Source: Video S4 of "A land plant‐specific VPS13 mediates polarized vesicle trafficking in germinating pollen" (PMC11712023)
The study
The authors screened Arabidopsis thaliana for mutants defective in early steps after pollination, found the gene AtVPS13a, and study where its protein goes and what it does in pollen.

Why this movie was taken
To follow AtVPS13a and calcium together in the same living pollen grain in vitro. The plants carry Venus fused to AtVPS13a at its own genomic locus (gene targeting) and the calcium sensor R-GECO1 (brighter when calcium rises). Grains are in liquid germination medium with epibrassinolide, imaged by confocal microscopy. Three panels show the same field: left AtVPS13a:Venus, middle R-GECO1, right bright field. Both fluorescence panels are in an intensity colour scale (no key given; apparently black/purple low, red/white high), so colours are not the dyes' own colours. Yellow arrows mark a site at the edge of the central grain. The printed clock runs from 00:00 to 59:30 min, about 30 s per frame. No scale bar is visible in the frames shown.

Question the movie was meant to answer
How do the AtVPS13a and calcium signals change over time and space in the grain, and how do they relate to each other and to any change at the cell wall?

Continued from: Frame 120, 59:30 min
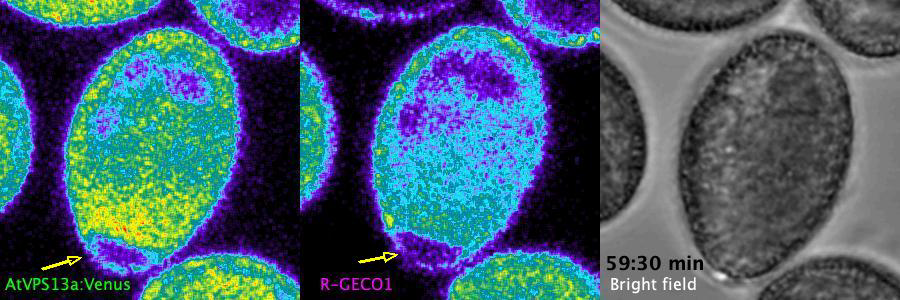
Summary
The vegetative cell of this pollen grain holds one pole for an hour, where calcium entry or release, AtVPS13a gathering and probable wall building coincide. R-GECO1 surges at about 00:30 and then, after small flickers at 12:30, 17:30 and 20:30, at 21:30-26:00, 30:30-35:00 with a partial trough, 39:00-43:00, 47:00-49:00 and 54:00-58:30. Each surge peaks locally, so supply at the pole briefly outpaces buffering and pumps, though the first also raised calcium at the opposite end. AtVPS13a repeatedly concentrates at the pole, then disperses inward, probably on streaming membranes. In most later surges it gathers about 1-1.5 minutes after calcium climbs and outlasts its fall, but it also gathered around 04:00 without a surge and before the one at 30:30.

A dim cap opens abruptly between 22:30 and 26:00, from almost nothing to nearly a tenth of the grain's length, holds, and deepens in smaller steps at about 41:00-43:00 and 56:00-58:30, while the grain's outline hardly changes. It is probably wall added at an aperture, although a local retreat of the protoplast could look the same, and such fast first opening makes that worth testing. No tube emerges.

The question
Partly answered. Calcium and AtVPS13a clearly share a pole (00:00, 24:00) and both fluctuate there, but not in lockstep. AtVPS13a gathers at 02:30-04:30 while calcium is low. In the surges peaking around 40:00, 47:00 and 57:00 it gathers after calcium begins to rise and is still dense as calcium falls (44:00, 50:00, 59:30), but at 29:30 it leads. Calcium may promote its delivery or retention, but another cue can suffice. Each lasting deepening of the cap (22:30-26:00, 41:00-43:00, 56:00-58:30) falls in a prolonged surge while AtVPS13a is dense; the 30:30-35:00 activity brings none. This links the three in place and time, and wall material is known to build up at the germination site before emergence [PMC5225640]. One grain without a wall marker or perturbation cannot show that calcium drives AtVPS13a, or that AtVPS13a builds the wall. Another grain of this study that did form a tube gathered AtVPS13a at the site about 16-12 minutes beforehand, dispersed it and gathered it again at emergence, without an obvious cap, so the cap is not shown to be a required step.

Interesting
First, a roughly 21-minute gap holding only small, failed rises gives way to surges starting about 4-9 minutes apart, often first as a band beneath the cap. The pole may become more excitable through plasma-membrane channels. I am confident of the change in pattern but not its cause; faster imaging of many grains, with channel blockers or altered external calcium, would test it.

Second, AtVPS13a leaves the pole as axial streaks around 01:00, 27:00 and 51:30, after surges. Vesicles marked by ARO1-GFP also gather transiently beneath the site before germination [PMC4404733], so such comings and goings may be general membrane traffic. The streaks are clear, actin's role is a guess; co-imaging LifeAct and organelle markers, and adding latrunculin, would test it.

Third, bodies excluding both reporters enlarge near the opposite end, from about 5% of that part of the grain near 18:00 to about 30% at 57:00 in the AtVPS13a panel. A vacuole forming opposite the germination site is known, although mainly once a tube is growing [PMC4404733], so vacuoles are the likelier identity, perhaps replacing cytoplasm displaced from there; some could be sperm cells. I am moderately sure they are real compartments and unsure of their identity; tonoplast and sperm markers with z-stacks would resolve it.

